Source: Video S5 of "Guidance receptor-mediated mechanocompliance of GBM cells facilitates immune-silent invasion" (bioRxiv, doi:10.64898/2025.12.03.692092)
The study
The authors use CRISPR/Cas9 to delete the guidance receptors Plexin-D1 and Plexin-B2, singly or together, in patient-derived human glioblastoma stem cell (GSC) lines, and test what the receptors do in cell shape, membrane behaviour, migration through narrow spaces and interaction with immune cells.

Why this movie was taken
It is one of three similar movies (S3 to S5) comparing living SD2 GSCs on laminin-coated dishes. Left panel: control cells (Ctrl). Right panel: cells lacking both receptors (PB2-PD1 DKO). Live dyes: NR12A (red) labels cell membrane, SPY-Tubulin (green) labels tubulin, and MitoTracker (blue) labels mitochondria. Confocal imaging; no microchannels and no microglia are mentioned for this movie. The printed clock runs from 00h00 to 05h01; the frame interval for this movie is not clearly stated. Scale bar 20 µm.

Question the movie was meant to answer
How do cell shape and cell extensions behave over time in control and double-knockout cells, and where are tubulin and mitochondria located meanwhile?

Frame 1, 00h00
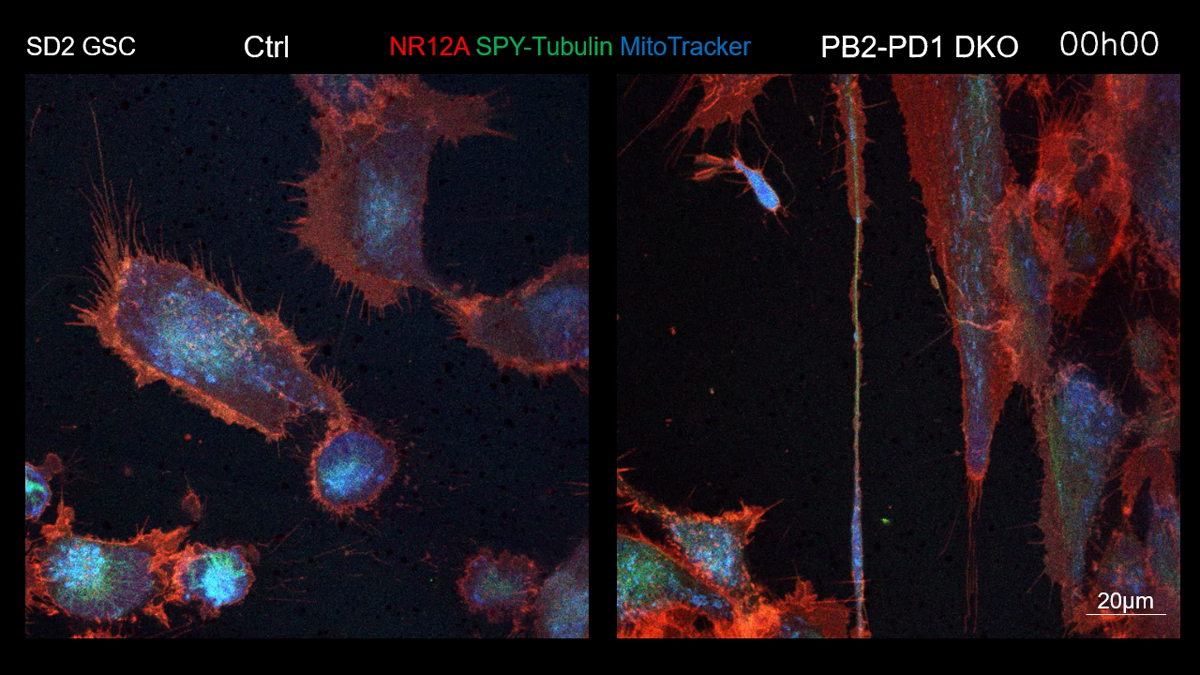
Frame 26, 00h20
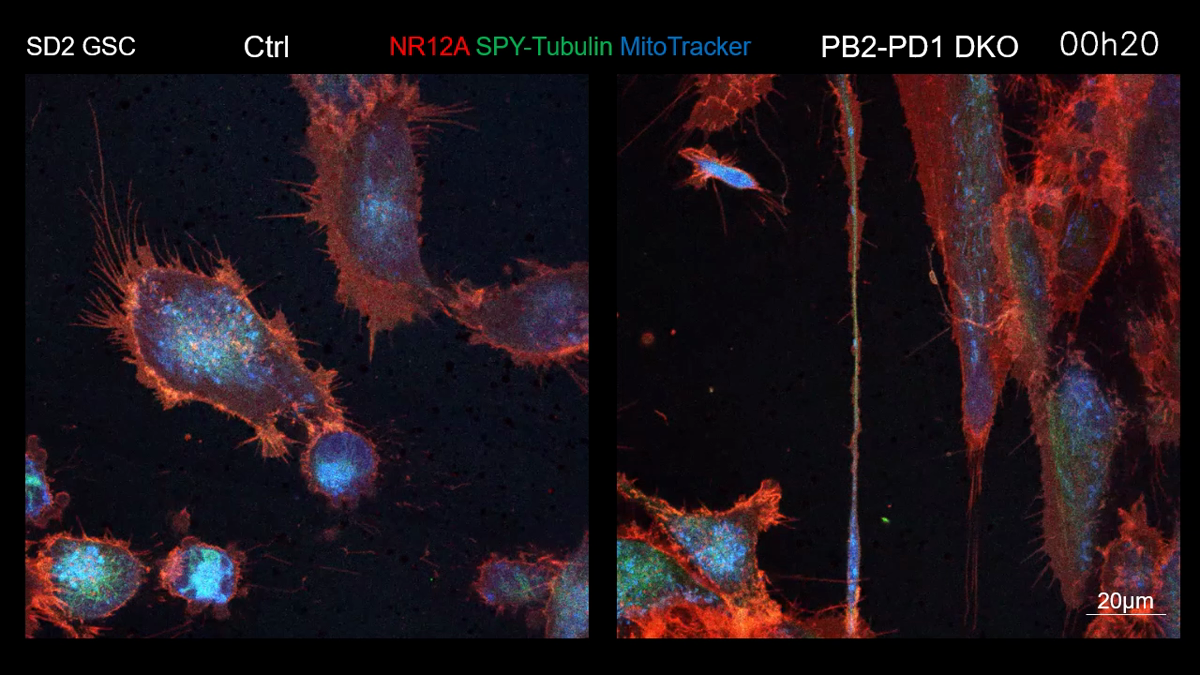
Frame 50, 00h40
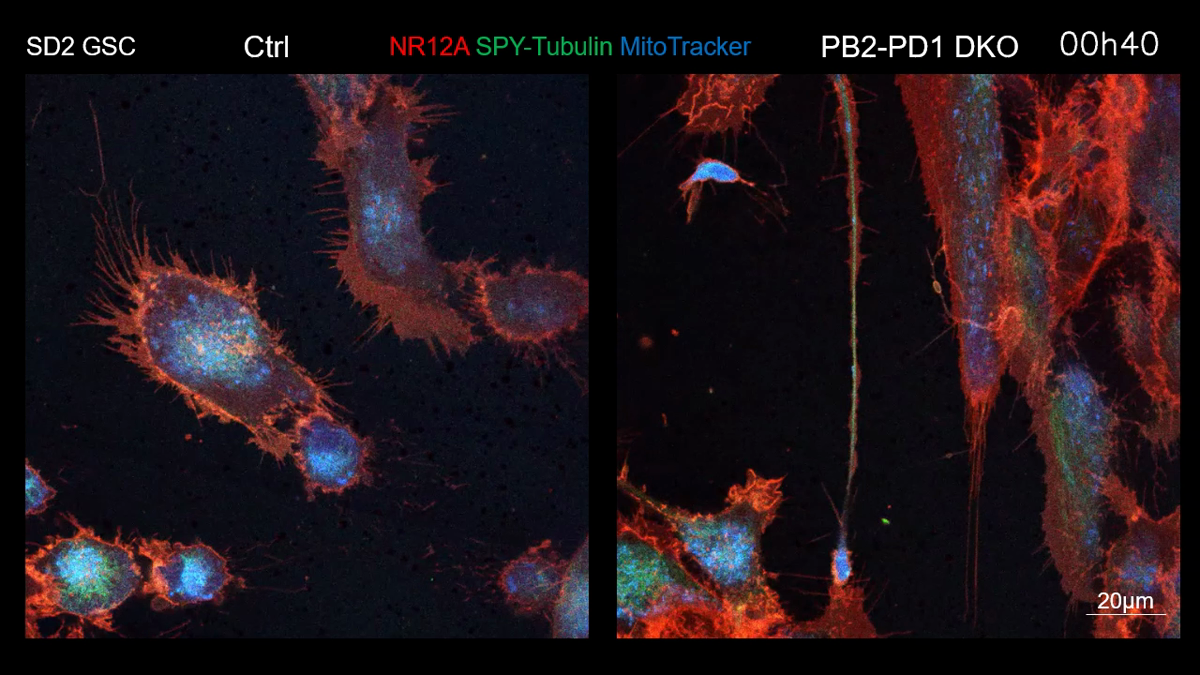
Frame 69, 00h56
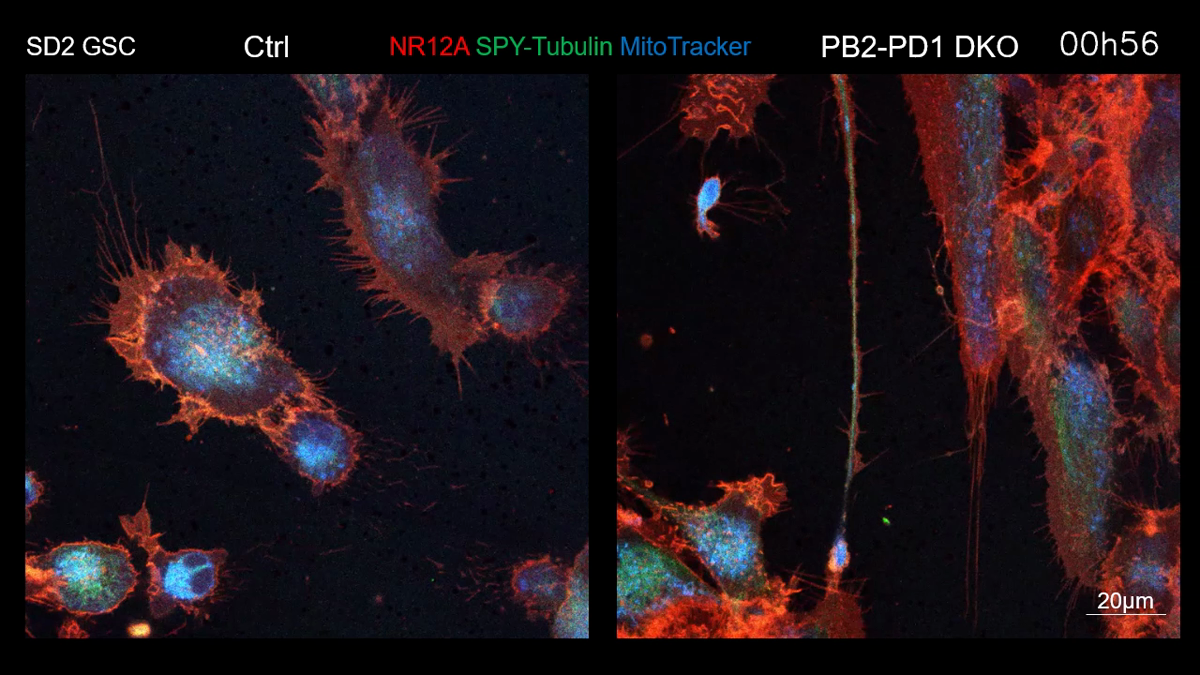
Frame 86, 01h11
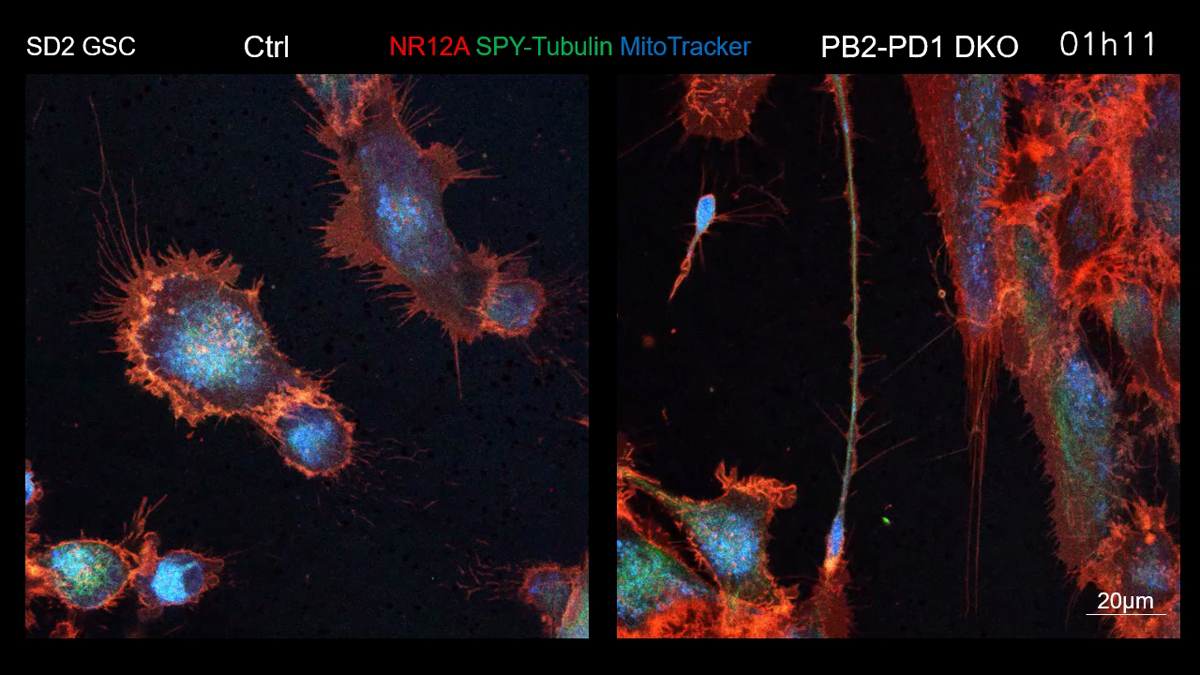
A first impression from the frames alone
A very small mitochondria-packed body protrudes, moves and changes direction repeatedly, with no distinguishable nucleus. Seen: a compact MitoTracker-bright body hauls in its rear, grows a tapering process (about 01h01-01h16), follows it, rounds up (about 02h23-02h43), then raises spiky fans on new sides until the end while its old fibres stay on the laminin. No nuclear shadow is resolved. Inference: it could be a self-propelled cytoplasmic fragment rich in mitochondria, perhaps pinched from a long process or tail, or simply a small intact cell. Enucleated fragments of other cell types can migrate (established), but a mitochondria-loaded fragment shed by a glioblastoma cell would be notable. Its unstable polarity might also reflect loss of plexin signalling.

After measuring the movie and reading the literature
Tiny crawling body, cell fragment or small cell
In one of three matching movies, a single body about 7 micrometres wide among plexin-deficient glioblastoma cells crawls and repeatedly changes direction for five hours; it may be a cell fragment without a nucleus, but with no DNA stain a small intact cell is nearly as likely.

The decisive test, a DNA stain, does not exist for this movie, and the body's birth is not filmed. Everything below rests on one body, found in one of the three laminin movies and not in the frames viewed of the other two, or of Video S6.

What is seen is solid. Across 60 different images about five minutes apart, the body travels about 56 µm and ends about 25 µm from its start, while debris checked in the later frames stays put. It heads up-left, turns down-left behind a long tapering process into which its contents flow, rounds up to about 7 by 6 µm, then turns back and puts out fans on new sides, leaving fibres on the dish.

Whether it has a nucleus is open. For a fragment: its estimated volume, 95-240 fL, is below that of a sphere matching a 9 µm control nucleus; stretched, it is under about 5 µm wide; and mitochondrial stain fills its centre, where both control nuclei measured exclude it. Against: intact knockout cells in the same panel also show no clear gap in that stain, so the missing shadow means little. Two control cells with obvious nuclei shrank to small cores with no visible nucleus. From about 200 minutes the body has a tubulin-poor centre about 3 µm wide; a milder dip appears in 2 of 9 frames of the process tip, so it does not prove a nucleus, nor exclude one. Fig. S3a shows a tiny isolated DAPI-outlined object in a related knockout. I put a fragment at about 50% and a small intact cell at about 40%.

Origin and cause are untested. The nearby process tip has similar width and stain but stays attached and withdraws. One body with no matched control cannot link changing direction to plexin loss.

The paper shows the body unmarked in Fig. S7g and treats fragments as debris. The nearest opened paper, on blebbisomes (PMC11906356), already reports motile, mitochondria-bearing bodies without a nucleus, including from glioblastoma cells. They bleb, whereas this body crawls with fans; that, in plexin-deleted stem-like cells, is all that would be new. A live DNA dye with z-stacks, and counts in control and knockout cultures, would settle it.

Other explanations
1) Small, retracted or dying intact cell with a small or condensed nucleus, about 40%. For: a 352 µm2 S4 control cell fell to about 77 µm2 in about 50 min and lost its nuclear shadow; a S5 control cell's core fell from 180 to 16 µm2 by 148 min; Fig. S3a (SD3 PD1 KO) shows an isolated object a few µm across with a bright DAPI outline; tubulin-poor centre; intact DKO cells here lack a clear gap. Against: the shrinking cells bleb or fade, they do not crawl with sheets; MitoTracker covers the tubulin-poor centre. 2) Optical section through part of a larger cell, about 5%. Against: closed membrane outline in long and round phases, no larger blurred mass. 3) Still joined to another cell, about 5%: a thin fibre links rear and top cell at frame 1, later isolated except for fibres. 4) Drift or spliced frames: rejected.

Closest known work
PMC11906356 (opened by keyword; Nat Cell Biol 2025): blebbisomes, no definable nucleus, average 10 µm and often over 50 µm2, functional mitochondria, motile independently of cells, released when a retracting cell leaves an attached part on a nanotube that is cut; glioblastoma line included. Same: size, mitochondrial stain, independent movement, tumour type. Differs: they bleb persistently, this body makes fans, spikes and retraction fibres; here no DNA stain and no filmed release. Left as new, if a nucleus is truly absent: one fan-driven example in plexin-deleted GSCs. Not opened, abstracts only: PMC12341899 (enucleated unicellular organisms migrate), PMC7500557 (nucleus dispensable for polarization and 1D/2D migration), PMC12376581 (nucleus-free fragments shed under shear), PMC7846610 (Plexin-B2 in glioblastoma).

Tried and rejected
Drift, splice. Missing nuclear shadow as proof of no nucleus: rejected, since 2 nucleated control cells lose theirs on shrinking and intact DKO cells here lack one. Tubulin dip as a colour-unmixing artefact: rejected, raw green dips too. Tubulin dip as proof of a nucleus: not specific, milder dip in 2 of 9 frames of the process tip. Pinch-off from the long process: not seen, its tip stays attached. Constant volume as proof that the whole body is in section: abandoned, about 2.5-fold spread. Genotype comparison: abandoned, n = 1.

